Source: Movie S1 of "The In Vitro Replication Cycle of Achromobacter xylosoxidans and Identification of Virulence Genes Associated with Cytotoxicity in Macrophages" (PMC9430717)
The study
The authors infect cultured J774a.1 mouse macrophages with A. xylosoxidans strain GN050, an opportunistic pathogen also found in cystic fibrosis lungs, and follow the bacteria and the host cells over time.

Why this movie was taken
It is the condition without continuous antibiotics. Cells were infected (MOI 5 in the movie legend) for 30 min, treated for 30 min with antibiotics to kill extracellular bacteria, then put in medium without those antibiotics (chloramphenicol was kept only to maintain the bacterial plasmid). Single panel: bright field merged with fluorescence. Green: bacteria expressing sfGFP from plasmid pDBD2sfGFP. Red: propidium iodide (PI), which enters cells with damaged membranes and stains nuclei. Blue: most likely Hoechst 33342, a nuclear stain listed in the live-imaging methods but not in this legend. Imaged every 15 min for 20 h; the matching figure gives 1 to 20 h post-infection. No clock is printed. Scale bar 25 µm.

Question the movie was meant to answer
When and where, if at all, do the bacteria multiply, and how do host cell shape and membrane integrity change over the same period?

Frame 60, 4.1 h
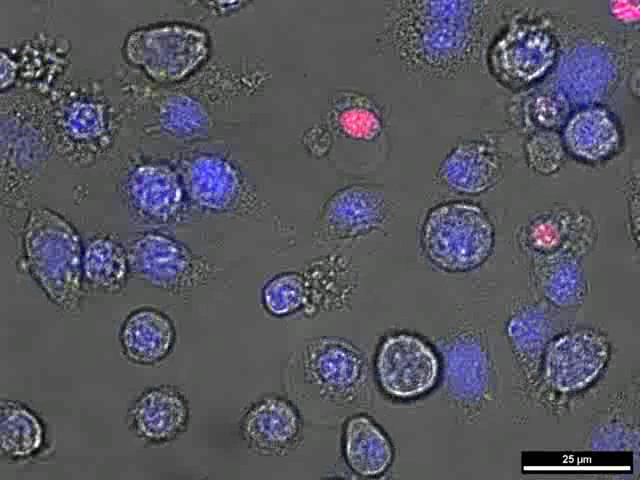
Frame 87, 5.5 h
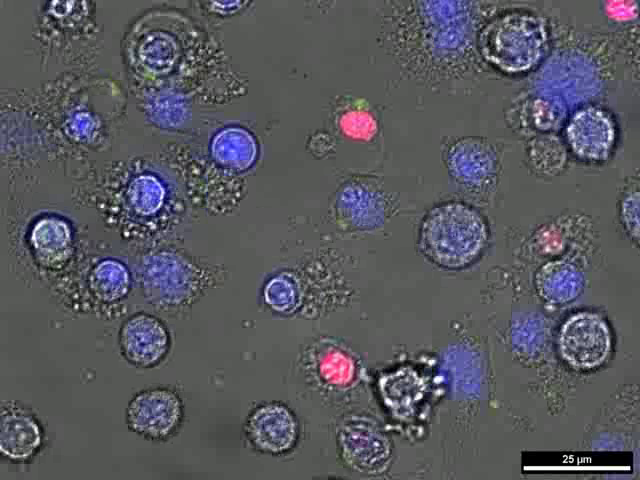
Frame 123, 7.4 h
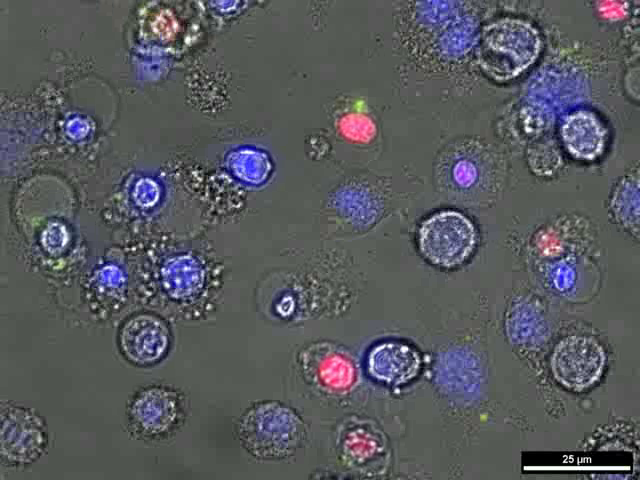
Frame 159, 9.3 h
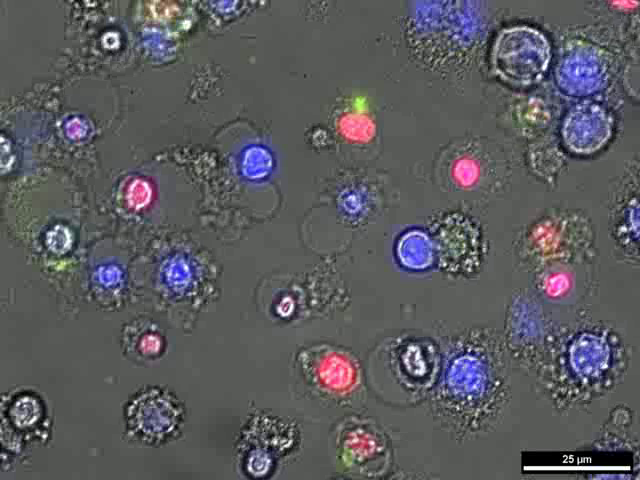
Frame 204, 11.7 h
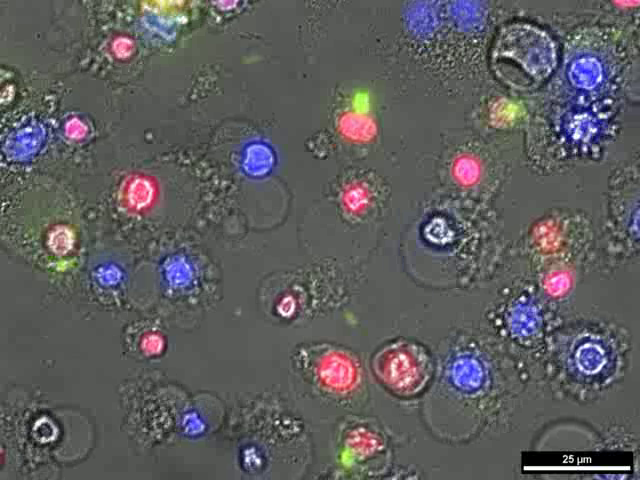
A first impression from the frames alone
A repeatable delay separates nucleus-cytoplasm splitting from a second, abrupt collapse of the nuclear body. Seen: after splitting, each nuclear body stays smooth and strongly stained, then quickly becomes a small refractile body, often beside a balloon. The approximate delays are 4.1 to 6.4 h, 5.9 to 8.0 h, 9.3 to 11.7 h and 9.7 to 11.3 h. PI rises only during or after this collapse. The notes treat splitting, ballooning and PI entry as stages but do not recognise the nuclear collapse as a separate, roughly timed step that is similar early and late in infection. Inference: a cell-intrinsic clock, such as ATP depletion followed by loss of ion gradients, may run once the cell has split, independent of rising bacterial load.

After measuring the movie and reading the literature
Blebbing macrophages usually collapse within hours
In 16 infected macrophages that could be scored, violent blebbing was followed about two hours later by ballooning or nuclear shrinkage however late it began, but the spread depends on how it is measured and the dead-cell dye entered after a far more variable wait.

Nothing in these movies can test the proposed clock: there are no ATP, ion or caspase reporters and no uninfected or drug-killed movie. What can be tested is the sequence and its timing.

A dying macrophage throws out bright vesicles, often separating into a smooth Hoechst-bright nuclear body beside a vesicle cluster. It keeps moving, then stops; vesicles fade, a balloon often appears and the nucleus shrinks or turns refractile. All four named cells do this, the lower-left one gradually.

I inspected 21 blebbing cells. Sixteen could be scored, and 16 of 16 collapsed or ballooned 1.6-3.0 h after bleb onset (mean 2.18 h). Five could not: one shows no clear collapse for 10.5 h, two change gradually, one fits about 3 h and one has an unclear onset. The scored delay showed no trend with onset from 4.0 to 11.75 h, or with local or whole-field GFP.

The tightness is less secure. Two motion measures on the same cells centre on 2.3-2.75 h but range over 0.75-5.0 h, and texture is as broad. I therefore keep "typically two to three hours" and drop "precise timer".

Movie S3, under constant antibiotics, repeats the sequence in 12 of 12 scored cells, but only 9 fall within 3.0 h. Extracellular growth is thus not needed for it.

Two corrections. The nuclear change is part of a whole-cell event, not a separate step; one cell balloons on time with its nucleus unchanged. PI follows eye-scored collapse by 0.25-8.5 h in Movie S1, so it is a poor death clock here.

The likeliest cause, inferred only, is apoptosis-like death passing into secondary necrosis, as drug-treated macrophages do through DFNA5. ExoU intoxication has the same order but was faster in HeLa. Pyroptosis, known for other Achromobacter strains, fits the long dye-excluding phase less well.

The source paper reports blebbing, PI entry and lysis, and its figures plot population signals; none of Figs 1, 2, 6 or 8 aligns single cells.

The freshest lead: PI entered within half an hour of the motion drop in 3 of 16 cells without antibiotics and 10 of 12 with them (p=0.005). With one field each, condition and field cannot be separated. Replicate fields with polymyxin B alone would decide.

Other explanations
1. AxoU, ExoU-like phospholipase (0.25). For: in HeLa ExoU gives blebbing with dye exclusion, blebs stop when the membrane fails, nuclei shrink in some cells. Against: dye entered about 30-40 min after blebbing in the example shown, faster than here. Untested.
2. Pyroptosis (0.15 for the scored cells). For: shown for other Achromobacter strains. Against: fast there, near 80% of peak PI within 1 h; here the shortest bleb-to-PI interval was 2.0 h in S1 and 1.5 h in S3.
3. Hoechst and light damage or chloramphenicol (0.05 alone). Shared by S1 and S3, so S3 does not exclude it. Uninfected PI stays low (Fig 1A, 6A), but those curves do not test bleb timing.
4. Eye-scoring makes the delay look tight: likely in part. Scoring was not blind, five cells were left out, and motion measures give about twice the spread.
5. Bacterial load sets the delay: not seen with 16 cells, but a weak effect is possible. Eye delay is somewhat longer in S3 (p=0.069) and more variable (p=0.06).

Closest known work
Nearest: PMC5216131 (opened): time-lapse of etoposide-treated macrophages going from blebbing to ballooning through caspase-3-cut DFNA5. Same sequence; differs in trigger, and no per-cell interval in the passages read.
PMC4111512 (opened): ExoU in HeLa, blebbing, bleb arrest at membrane damage, nuclear shrinkage in some cells; same order, much faster.
PMC7614980 (opened): Achromobacter T3SS pyroptosis; same genus, no staged nuclear event found.
PMC8289853 (opened): two dead-cell dyes enter at different times in GSDME-deficient cells; relevant to PI lag.
PMC10657445 (opened): NINJ1 acts after metabolic death.
PMC6288192, PMC9754625, PMC12697764: search hits only, not opened.
Left as new: per-cell interval in this infection, its lack of correlation with onset time and GFP, and the PI-lag difference with antibiotics. Searches found no published interval; they cover titles and abstracts only.

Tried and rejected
Texture onset and offset: spread of about 0.25-5 h, sensitive to window and threshold; kept as evidence against tightness. Nuclear diameter from colour failed in refractile or overlapping cells, so only clean cells are quoted. Largest-motion-drop picked early steps in G, I and W at 0.75 h. PI onset is later in the merge than in the channel movie (collapse to PI: median 3.3 versus 1.7 h). Frame-difference detection of source images missed late images; a fixed 4.5-frame grid replaced it. GFP dependence tested, not found. Cells turning PI-positive without clear blebbing were not scored. Re-examining O, S, R, V, X gave V as a non-collapsing cell.

